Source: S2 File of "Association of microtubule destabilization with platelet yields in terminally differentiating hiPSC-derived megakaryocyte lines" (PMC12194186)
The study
The authors work with imMKCLs, megakaryocyte lines derived from human induced pluripotent stem cells and kept dividing by doxycycline-dependent c-MYC, BMI1 and BCL-XL. Removing doxycycline starts terminal differentiation, a process of about six days. They study how such cells make platelets in culture.

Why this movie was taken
To follow single cells of two populations side by side, the original imMKCL line (bulk culture, left) and a subclone of that line (right). Cells were differentiated in bulk to day 3, stained with the membrane dye DiD (shown in grey) and plated at low density in 200 x 200 x 100 µm microwells, seen as a faint grid, in static culture. Confocal imaging with a 4x lens began at about day 3.5; Z-stacks were collapsed. Small, dim objects may be missed at this magnification. Some microwells may hold more than one cell; these were excluded from the analysis. No clock or scale bar is visible, and the frame interval is not stated.

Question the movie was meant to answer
Do individual cells release platelet-sized particles, when and how many, and how do cells compare within and between the two populations?

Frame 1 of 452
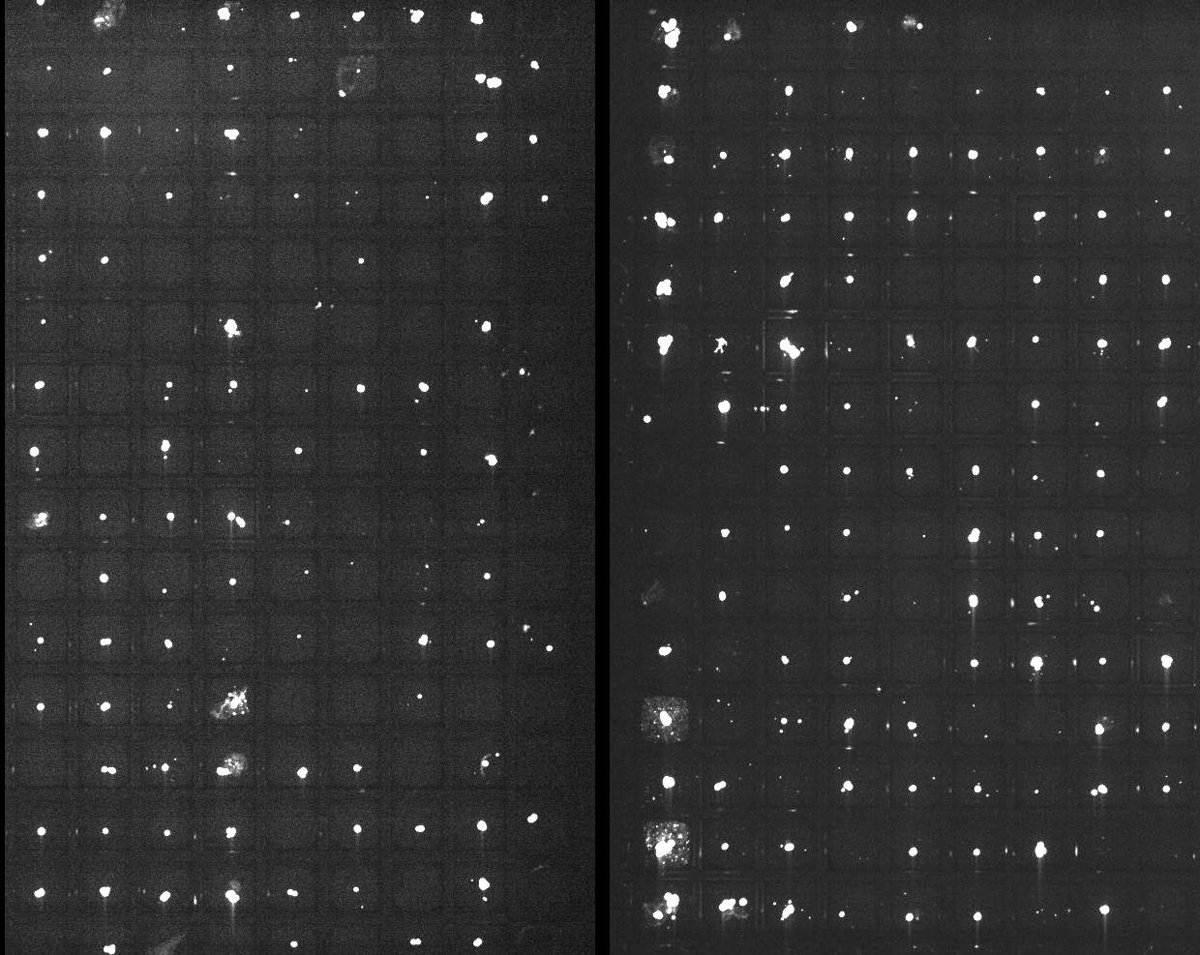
These are human megakaryocytes that stopped being driven to divide about three and a half days ago, when doxycycline withdrawal shut off c-MYC, BMI1 and BCL-XL. In megakaryocytes generally, maturation brings polyploidy, enlargement and a large internal membrane reserve. Microtubules and actomyosin then remodel that reserve into proplatelets, or into fragments shed more directly, and platelets come from these. DiD sits in lipid membrane, so a cell that breaks up should pass its dye to its particles. The dye cannot tell a platelet from an apoptotic fragment, however. Each microwell keeps a cell's products beside their parent, so the movie can test whether output is shared by all cells or comes from a few, in the bulk line and in the subclone.

Most occupied wells in both populations hold a compact, rounded, intact-looking cell, so most cells have not visibly fragmented. Their sizes vary, perhaps reflecting ploidy or maturity, though lobed clumps probably contain several cells. A few cells are ahead: two subclone wells along the inner edge are already full of fine particles around a bright body, and several bulk wells hold ragged, diffuse material. One subclone cell has a branched outline, possibly proplatelet-like. Particles already present could also be debris carried over from bulk culture.

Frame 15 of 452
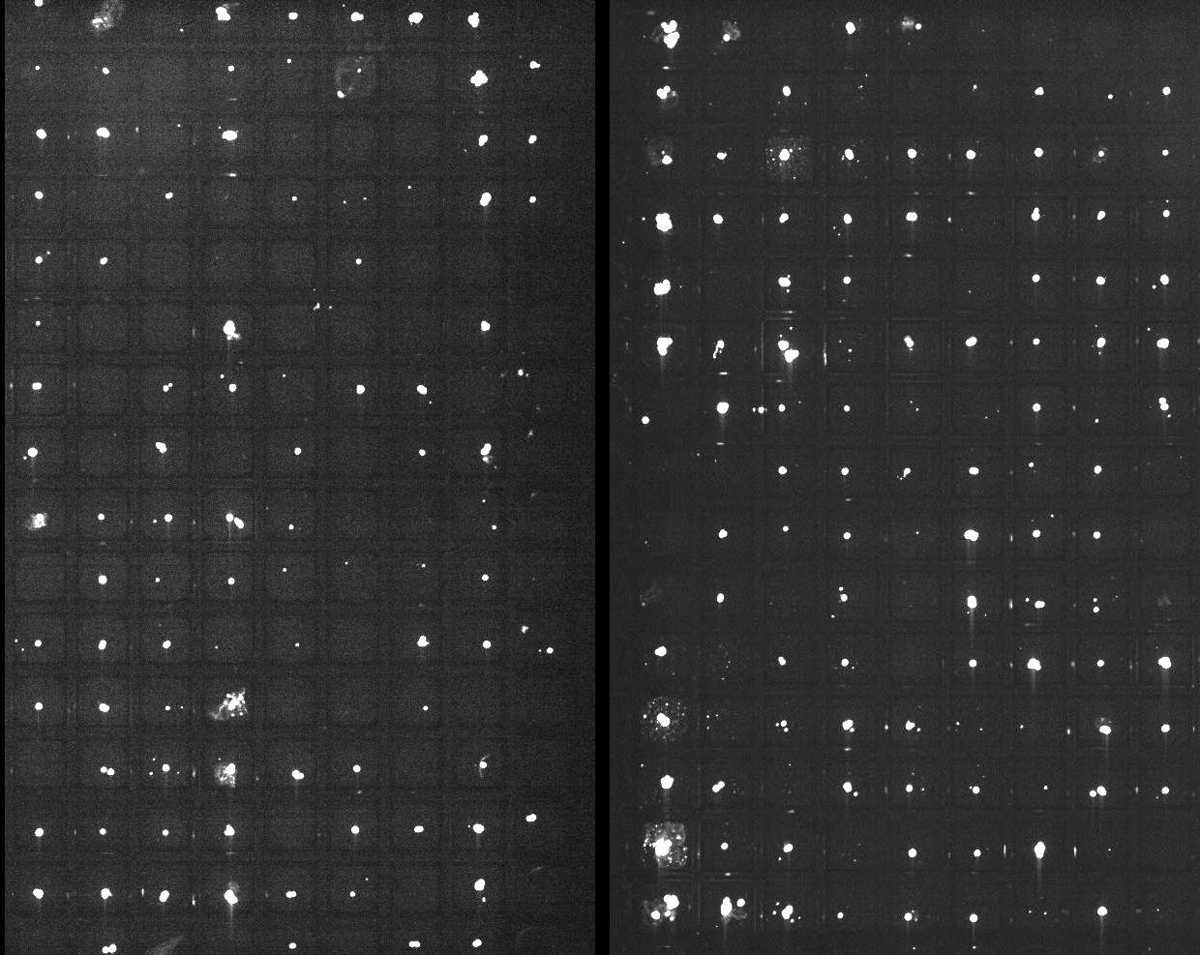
One subclone megakaryocyte has now fragmented on camera. The cell in the third well of the third row is compact until about frame 11, and a fine DiD-positive haze fills its well by frame 13, while a bright body that is not visibly smaller remains at the centre. So abrupt a change suggests a burst of shedding, probably the breakup of stored membrane, rather than slow elongation of proplatelets. No shafts are resolved, though, and at this magnification I cannot exclude brief proplatelets or apoptotic blebbing. Since the body has not visibly shrunk, much of the cell may have stayed behind, or a second cell may be present.

No comparable new cloud appears in the bulk line, although one cell at its inner side comes to sit beside a loose, paler mass. Most cells in both populations remain compact, so release is not synchronous. In the older subclone cloud of row twelve about a quarter of the resolvable particles are lost while the rest stay spread across the well, so lysis, clumping or dimming is likelier than settling onto the body. The branched subclone cell loses its many-armed outline but keeps pulling arms in and putting new ones out, ending with one long arm, so active, possibly proplatelet-like, remodelling continues.

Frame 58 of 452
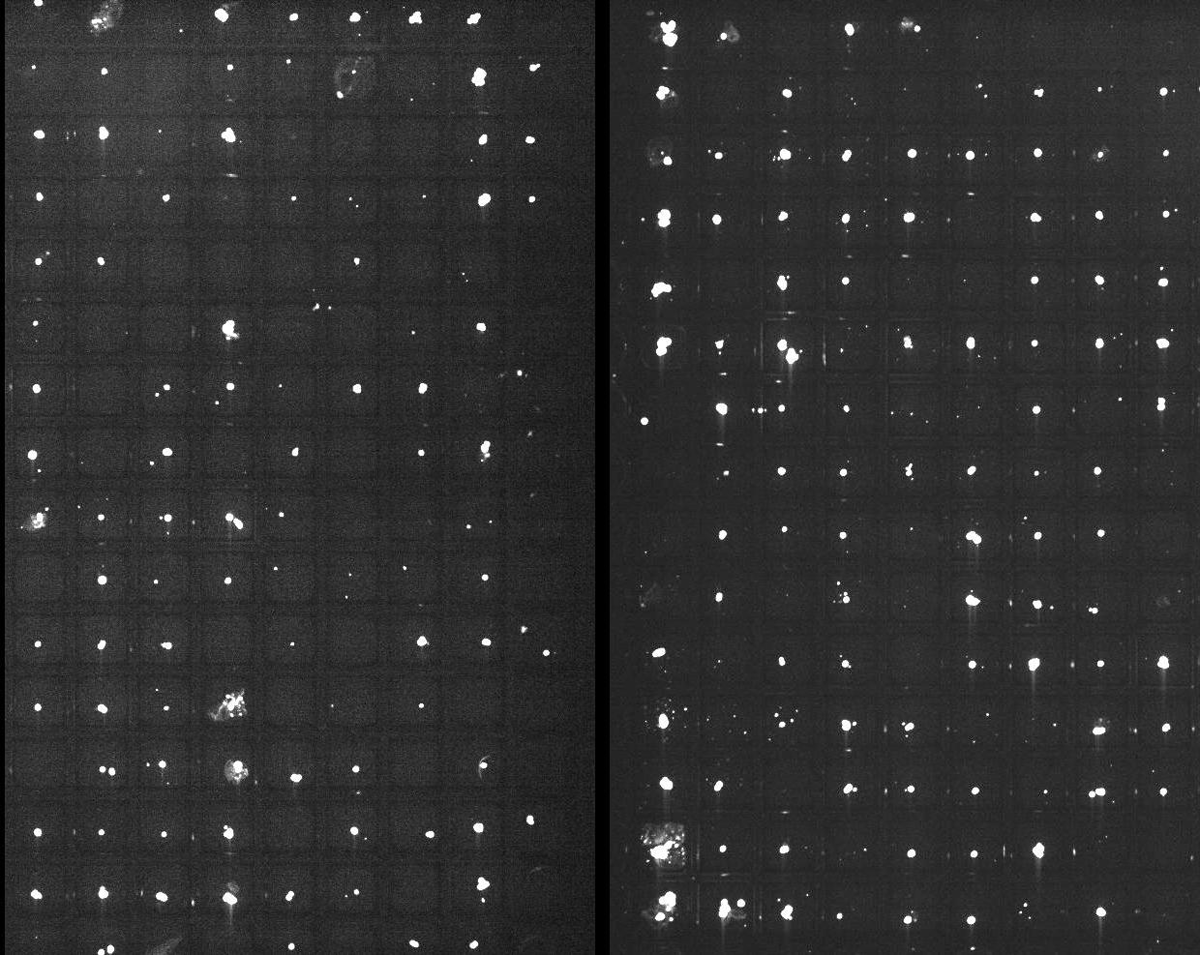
No new burst of shedding is evident in either population; the main changes are the loss of particles already released and reversible process extension by two subclone cells. Around the megakaryocyte that fragmented earlier, the fine DiD-positive cloud thins soon after its peak and only a few particles remain beside the bright body. The older cloud near the bottom of the subclone's inner edge shrinks more slowly to a few larger spots, while the densest one persists. The particles have probably stuck to each other or to the parent remnant, or some have lysed or dimmed below detection. Counts made after a burst could therefore underestimate release.

The subclone cell at mid-height in the fifth column extends a single tapered process, longest at about frames 35 to 47, and then shortens into a lobed shape without shedding a cloud. This is probably proplatelet-like elongation that the cytoskeleton can pull back. The earlier branched cell likewise draws in its arms and ends compact. Most megakaryocytes in both populations stay compact, and the bulk wells with ragged material keep it, suggesting cohesive remnants rather than free particles.

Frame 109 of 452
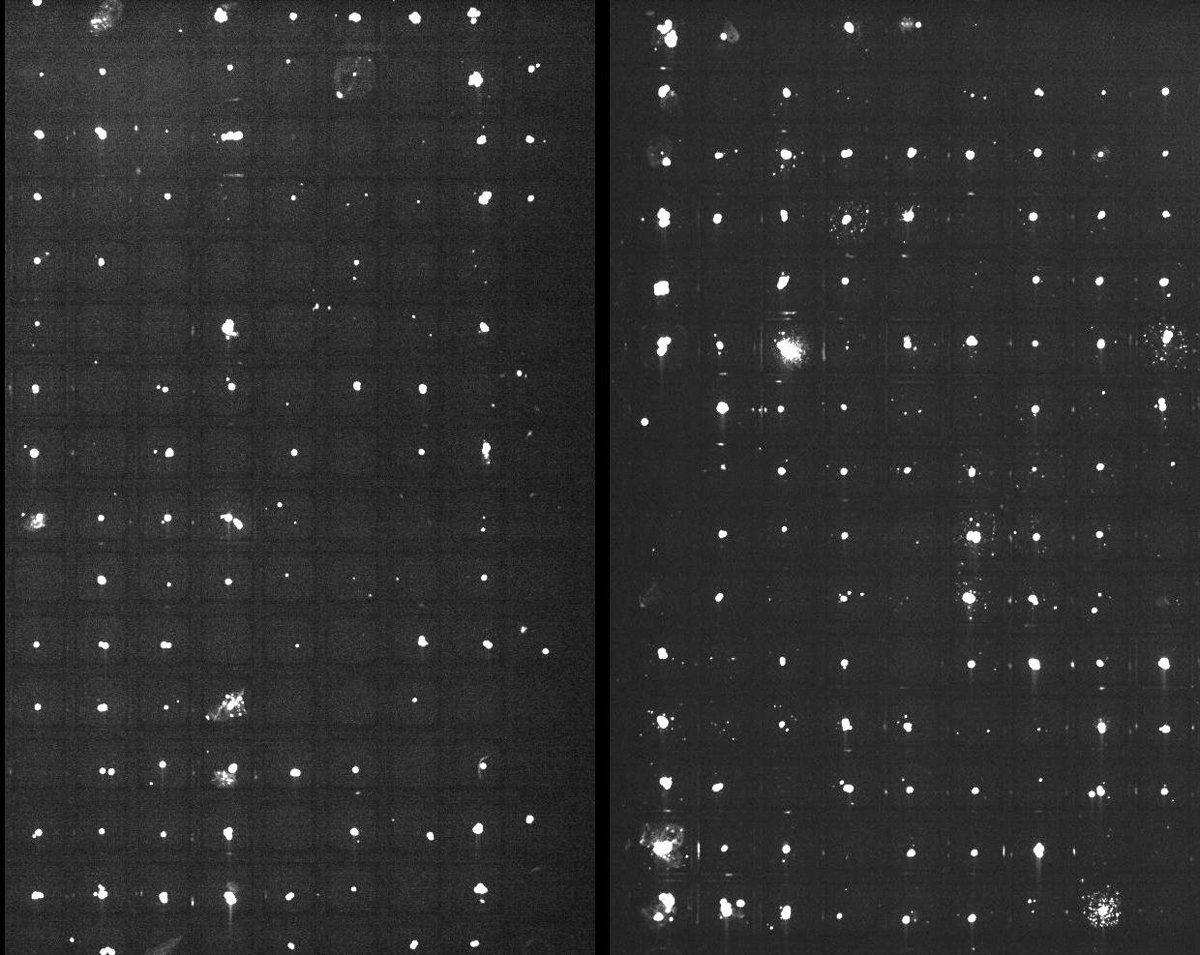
Shedding now becomes repeated in the subclone: six wells fill with DiD-positive particles one after another. A megakaryocyte below mid-height goes first (about frame 75), then the well directly above it (91), and later cells in the fourth row, at the outer edge of the sixth row and in the bottom row, and last a large doublet in the third column. Some clouds fill the well within one or two frames, but those at the outer edge and in the bottom row build over ten or more, so release can be a burst or a run. For several frames after its burst the first cell carries thread-like extensions. In a higher-magnification movie of the same study, a cell likewise puts out short finger-like processes just before it breaks into particles, so brief proplatelets probably take part. The staggered timing argues against a single culture-wide trigger, although neighbouring bursts could be linked.

Bulk cells are not wholly silent. A small one in the fourth row, third column sheds a sparse halo at about frame 92, which is nearly gone within six frames and leaves the body intact.

Bright bodies remain in the subclone wells without visible shrinkage, though two wells already held paired bodies. A fourth-row, fifth-column cell extends short, thin processes. The fifth-column cell that had lengthened is compact again.

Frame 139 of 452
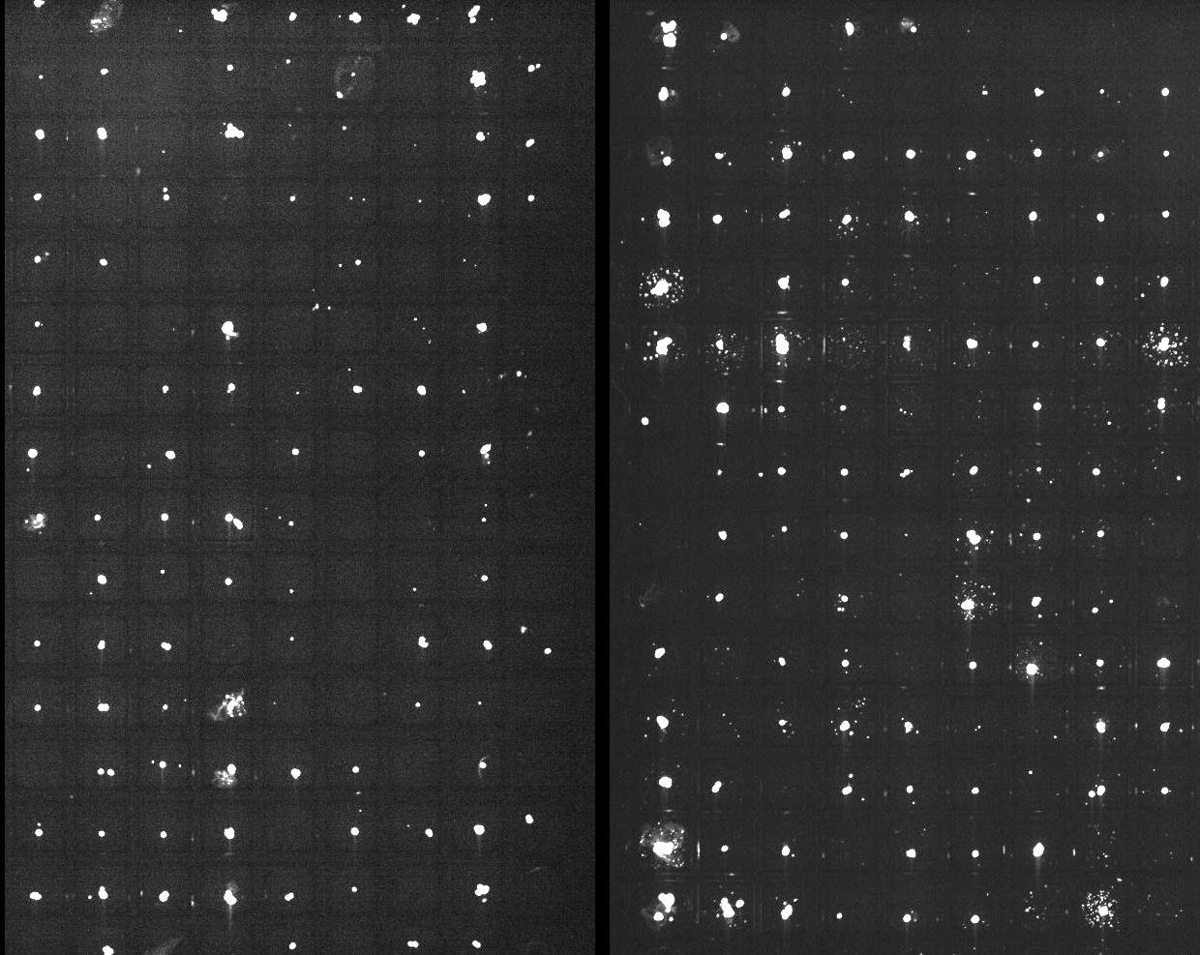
Shedding continues in the subclone, while the bulk line shows no burst in this stretch. The doublet in the third column disperses its dense DiD-positive cloud across its well within a few frames, then loses most of it, leaving lobed bodies and a few coarse spots. At about frame 132 the neighbouring second-column cell of the sixth row, the one with branching arms at the start, bursts from a compact state and keeps its body. A cell that extended and withdrew processes can thus still fragment later, so elongation and abrupt release may be stages of one programme. At almost the same time a clump in the fifth row of the first column surrounds itself with coarse particles, and the clump below it begins to. Near the end, a cell in the eleventh row develops a fine haze, probably another release.

The tenth-row well, whose first cloud had thinned, fills again. Either its remaining body sheds in more than one episode or a second cell has followed the first, so the residual bodies need not be spent nuclei. The spiky fourth-row cell holds its thin processes until about frame 120, then draws them in and rounds up with only a few spots beside it.

On the other side of the doublet, a well with only a small body gains a faint haze soon after the doublet's burst. Some particles probably drifted over the wall, so counts per cell could be blurred.

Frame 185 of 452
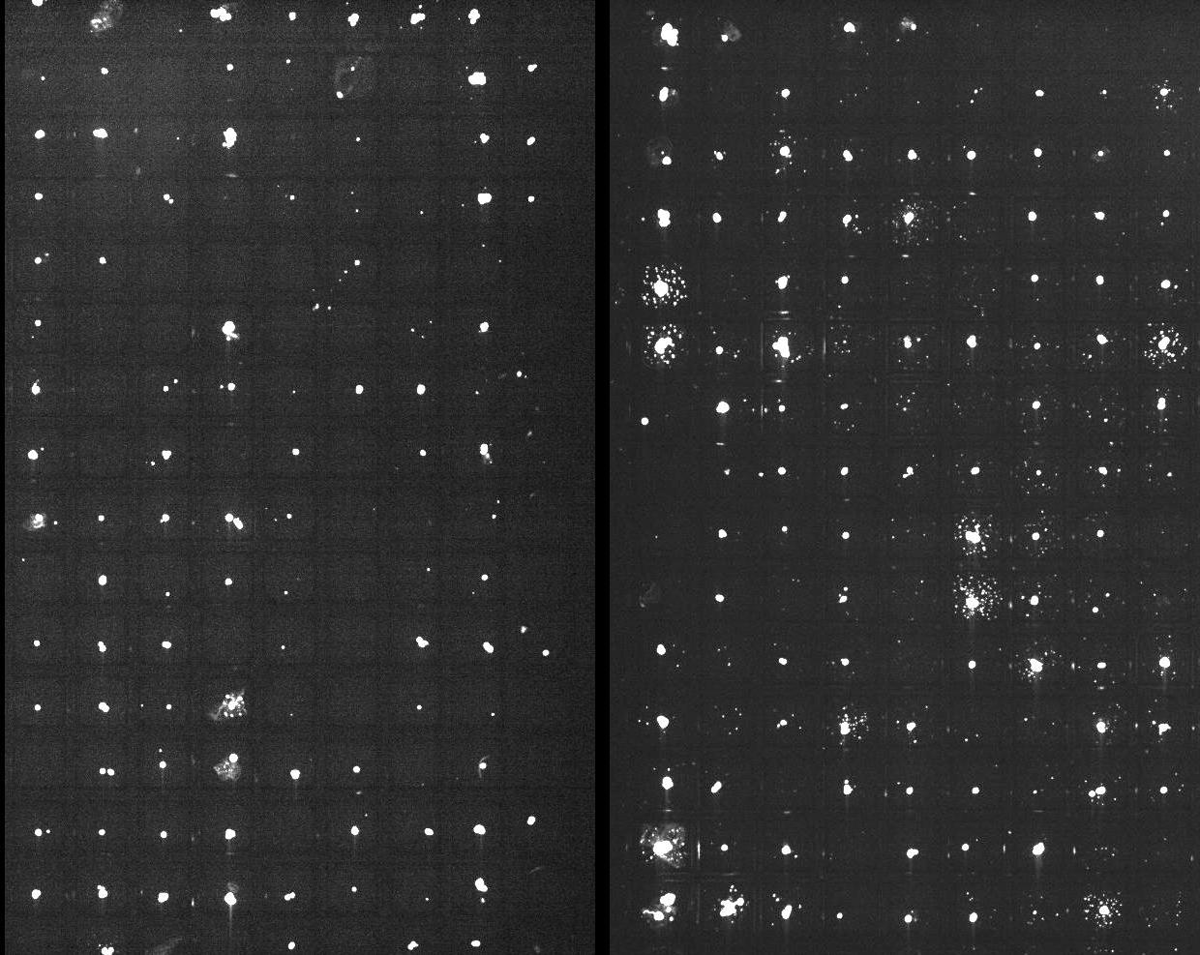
Release in the subclone is spreading to more cells and recurring in wells that have already shed, so platelet-sized output looks episodic rather than a single terminal event. The strongest case is the bottom-row cell of the eighth column. Its first cloud is still present when a second, denser burst refills the well at about frame 147. The outermost eleventh-row cell sheds a fine haze at almost the same moment, which is nearly gone within ten frames, so some episodes would be missed by sparse sampling. The clumped body in the first column of the sixth row goes on filling its well, fourth-row and twelfth-row cells build clouds gradually, and the outermost second-row cell begins late with a small halo. The ninth-row well refills in steps beside its still-active tenth-row neighbour. The eleventh-row, seventh-column haze nearly clears, then a coarser cloud appears. One megakaryocyte may be spending its membrane reserve in stages, but a second cell in the same well fits equally well.

Older clouds thin or coarsen at different rates, probably through aggregation or loss. Sparse particles now lie in several wells without an obvious shedding cell, strengthening the case for drift between wells.

Bulk cells show no free cloud here. One ragged remnant spreads at about frame 171 into a pale, cohesive patch, more like deterioration than platelet release.

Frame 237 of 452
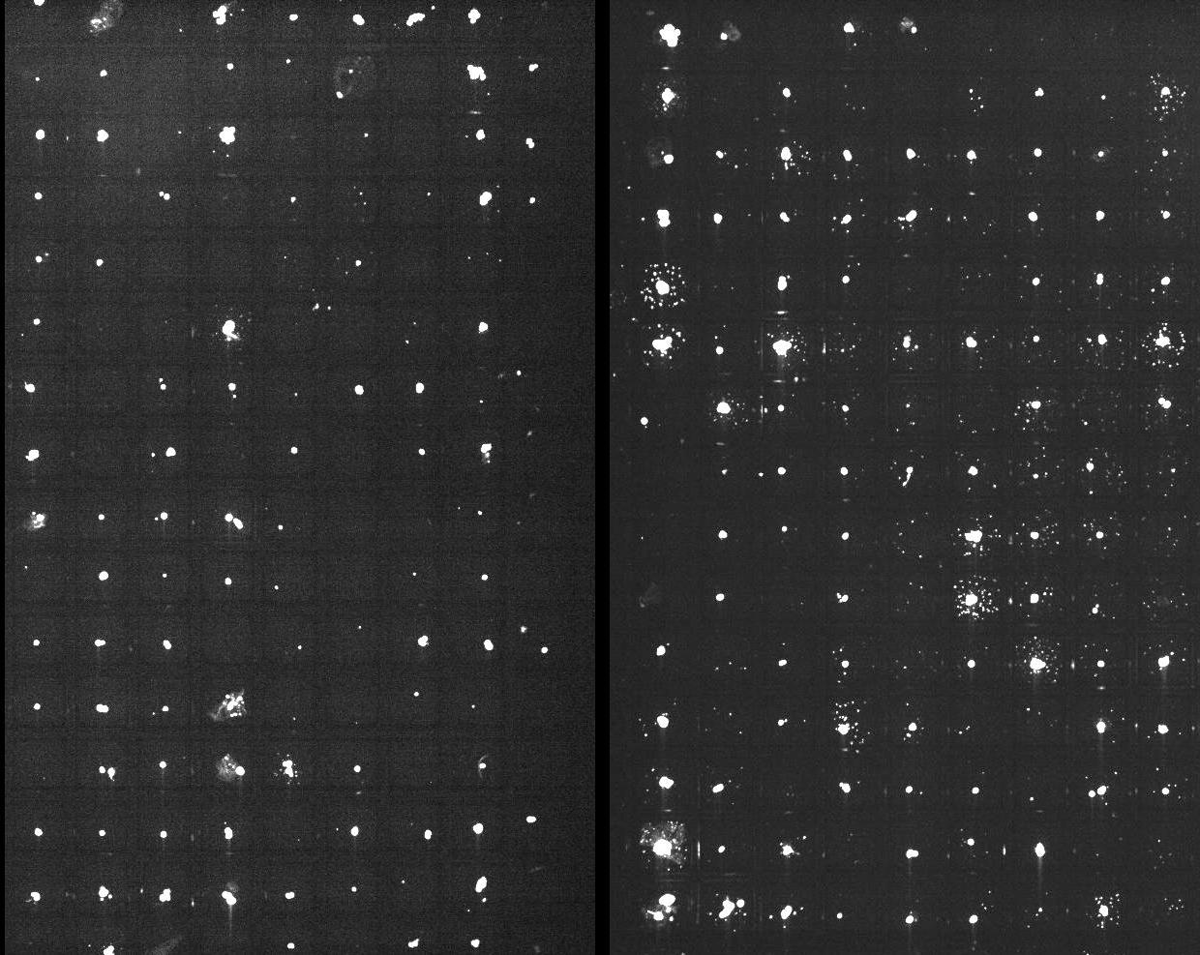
Platelet-sized release is clearly not confined to the subclone. At about frame 223 a bulk megakaryocyte in the fourth column at upper mid-height fills its well with fine DiD-positive particles in a single frame, a burst as abrupt as those in the subclone. More than half of the resolvable particles are gone about ten frames later, leaving a loose halo round a body of unchanged size. Just after it a bulk cell in the fifth column near the bottom, compact until then, is ringed by fewer, more lasting particles. The populations therefore differ in how often cells shed, not in whether they can, although the dye cannot exclude apoptotic blebbing. One of a pair of bulk cells in row thirteen also puts out irregular processes. Most bulk cells remain intact.

In the subclone, the outermost second-row cell follows its earlier small halo with a full burst at about frame 204. The sixth-row, third-column doublet sheds again, a seventh-row cell farther out builds particles and then bursts near frame 221, and the large second-column cell in that row starts at the end. Other clouds, including the fourth-row one, thin out, while the tenth-row cloud persists.

The fifth-column, eighth-row cell rounds up, then extends a long curved shaft with little free debris, a second round of probably proplatelet-like elongation. Slow extension and abrupt fragmentation thus coexist.

